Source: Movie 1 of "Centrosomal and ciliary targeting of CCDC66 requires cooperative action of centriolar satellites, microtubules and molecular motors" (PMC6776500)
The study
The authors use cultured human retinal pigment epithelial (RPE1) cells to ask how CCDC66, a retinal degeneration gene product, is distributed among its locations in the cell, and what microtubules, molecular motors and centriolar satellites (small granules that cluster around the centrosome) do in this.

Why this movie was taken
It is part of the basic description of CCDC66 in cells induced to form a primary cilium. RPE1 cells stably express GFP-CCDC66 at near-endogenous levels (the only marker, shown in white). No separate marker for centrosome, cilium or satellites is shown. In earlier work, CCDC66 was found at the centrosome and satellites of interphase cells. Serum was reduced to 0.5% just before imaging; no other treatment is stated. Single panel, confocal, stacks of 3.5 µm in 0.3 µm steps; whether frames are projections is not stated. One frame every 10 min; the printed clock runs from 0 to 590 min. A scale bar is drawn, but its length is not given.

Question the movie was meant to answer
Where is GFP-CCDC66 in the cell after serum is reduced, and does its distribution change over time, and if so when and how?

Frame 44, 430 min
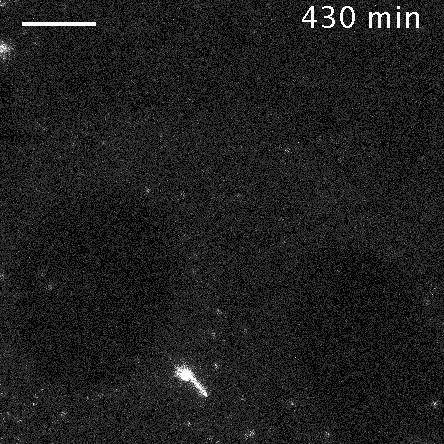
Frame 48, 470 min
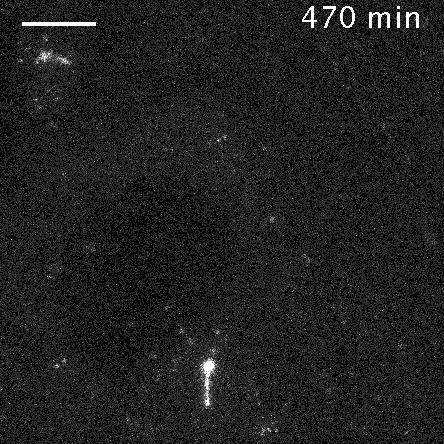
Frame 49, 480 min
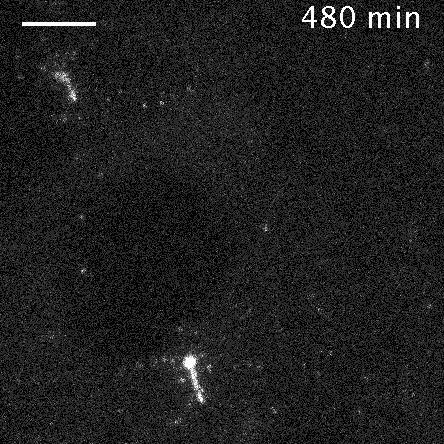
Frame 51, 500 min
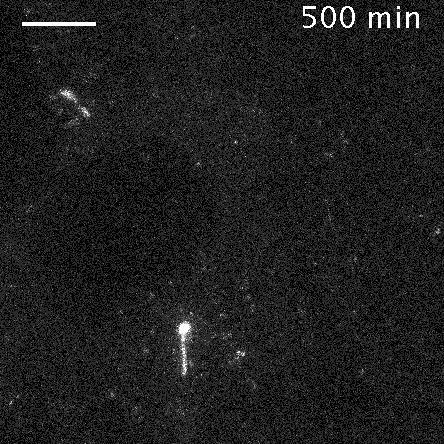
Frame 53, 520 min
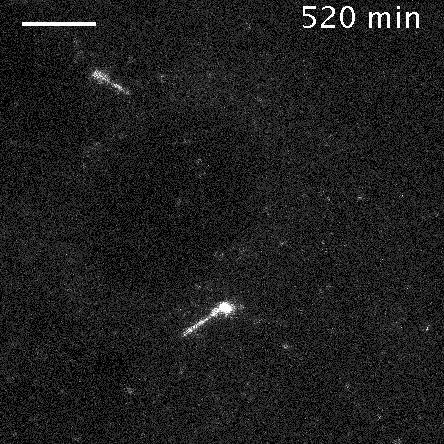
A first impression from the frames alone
CCDC66 is brighter at the tip during growth and more even once growth slows. Seen: the shaft tip is brighter than the outer shaft at about 440-490 min while length increases, then more even by 500 min, and the outer third is dimmer at 550-570 min. Known: reports differ on a ciliary tip pool (tip-protein group in PMC12170345; no prominent endogenous tip pool in mouse kidney cells in PMC12324684). Inference: a tip pool tied to growth would reconcile them, with CCDC66 sitting at growing axonemal plus ends and leaving when growth stops.

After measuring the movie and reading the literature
Young cilia briefly carry bright CCDC66 near tip
In two of two cilia filmed while forming, the protein CCDC66 was briefly brighter at the far end and later was not; in one of the two the excess vanished while the cilium was still lengthening quickly, so the proposed link to growth is not supported.

What could not be tested comes first: the movie has one colour, no 3D coordinates and no ciliary marker, so cause is open, and only two cilia can be measured.

When serum is reduced, RPE1 cells build a primary cilium and GFP-CCDC66 appears along it. The first reader saw the far end brighter during growth and more even later. The observation holds. In the first cilium the tip is 1.17-1.65 times as bright as the shaft just inside it in 6 of 6 frames at 440-490 min, against 0.83-1.05 for a simulated uniform rod, two frames by a wide margin; the excess is gone from 500 min and an outer segment is dim at 550-590. A second cilium in the same movie also has an early bright end at 470-500 min, up to 2.4 fold, clear in 3 of 4 frames against a null matched to its dimness. So early, transient tip excess is seen in 2 of 2 cilia.

The proposed meaning, a pool on growing ends that leaves when growth stops, is not supported. It fits 1 of 2 cilia. The second lengthens by 3.25 px per frame at 510-570 min without a tip excess, and by 1.2 when it has one. I do not claim the opposite relation: that negative correlation disappears within its error when the hand-set ends are jittered. In the first cilium growth, length and time change together.

Where the excess goes differs between the two. In the second cilium the patch lags behind the tip (slope 0.28, range 0.14-0.38, where 1 means riding the tip), although the whole-signal centroid moves more, 0.42-0.48. In the first, the bright zone follows the tip (0.95) until 540 min and then retreats, which a fixed deposit does not explain; tilt, limited z-range or redistribution might. Near-immobile axonemal CCDC66 in 48 h cilia and lattice binding in vitro fit a left-behind deposit, but this remains inference from one cilium.

The source paper uses the movie only to state that CCDC66 reaches the cilium; Figs 5, S1, S4 and S5, viewed, contain no tip time course. The nearest paper opened reports no prevalent endogenous tip pool but a tagged tip pool in mouse kidney cells, a contrast that tagging or expression could explain without growth. What is left as new is modest: the tip excess is early and temporary in two of two cilia. Two-colour 3D imaging of many forming cilia, with photoconverted CCDC66, would decide.

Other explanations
1. Growth-coupled plus-end pool (first reader), about 15%. For: cilium 1, rho +0.73, partial for length +0.43, autocorrelated frames; its bright end follows the tip to 540 min. Against: cilium 2 grows fast without an excess; cilium 1 at 400-430 has none.
2. Tilt, z-range or membrane geometry: about 25% for the bright tip, about 45% for the late dim outer third. For: one colour, projection method unstated, dim segment appears within 10-20 min after a bent frame; cilium 1 profiles match best when scaled by length. Against: bright end lasts 4-6 frames in two cilia through several orientations; patch slope in cilium 2 is below the tilt value. Cannot be run: 3D length.
3. Redistribution or dilution of a fixed ciliary supply, about 5% alone. For: summed shaft signal in cilium 1 is 22-28 thousand from 480 min. Against: cilium 2 total rises from about 8-10 to 13-15 thousand.
4. Satellite or vesicle at the tip, about 3%: would need 40-60 min attachment in both cilia.
5. Noise or clipping, about 2% for the strongest frames.

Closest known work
PMC12324684 (nearest, opened in passages): endogenous CCDC66 in mouse IMCD3 cilia is punctate on the axoneme without a prevalent tip pool, while miniTurbo-CCDC66 in the same cell type is also at the ciliary tip. Same: CCDC66 can be at the tip. Differs: no tip-to-shaft time course in a forming cilium in the passages read. Left as new: the excess is early and transient, in 2 of 2 RPE1 cilia.
PMC12170345 (opened in passages): CCDC66 belongs to the ciliary tip module; in vitro alone it binds along the lattice and does not pause growth; scaffold for partners. No growing-cilium CCDC66 time course in the passages read.
PMC6776500 (source, opened): axonemal and immobile at 48 h.
PMC5222566 (not opened, abstract opening): CEP104 rides on ends of elongating and shrinking cilia.
PMC8724769 was unavailable. Searches 21, 22, 27-30, 34, 35 found no report of a transient CCDC66 tip pool; the collection is partial.

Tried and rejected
Went against my reading: (a) cilium 1 bright end follows the tip to 540 min, slope 0.95; (b) the negative ratio-growth correlation of cilium 2 is not robust to end jitter; (c) whole-signal centroid in cilium 2 moves with slope 0.42-0.48, so signal is not all fixed; (d) profile correlations are inconclusive, cilium 1 fits length scaling best, cilium 2 favours base alignment only narrowly over scaling at lags 3-4 and scaling at lag 2; (e) tip against whole shaft in cilium 1 is only 1.02-1.34.
Technical: frame 43 auto-trace followed satellites and was re-seeded. Cilium 2 at 450 min is too short and 590 min is faint; excluded. Cilium 1 ratio is confounded with time (rho -0.84). Scale bar measurement failed, so nm/min values are approximate.

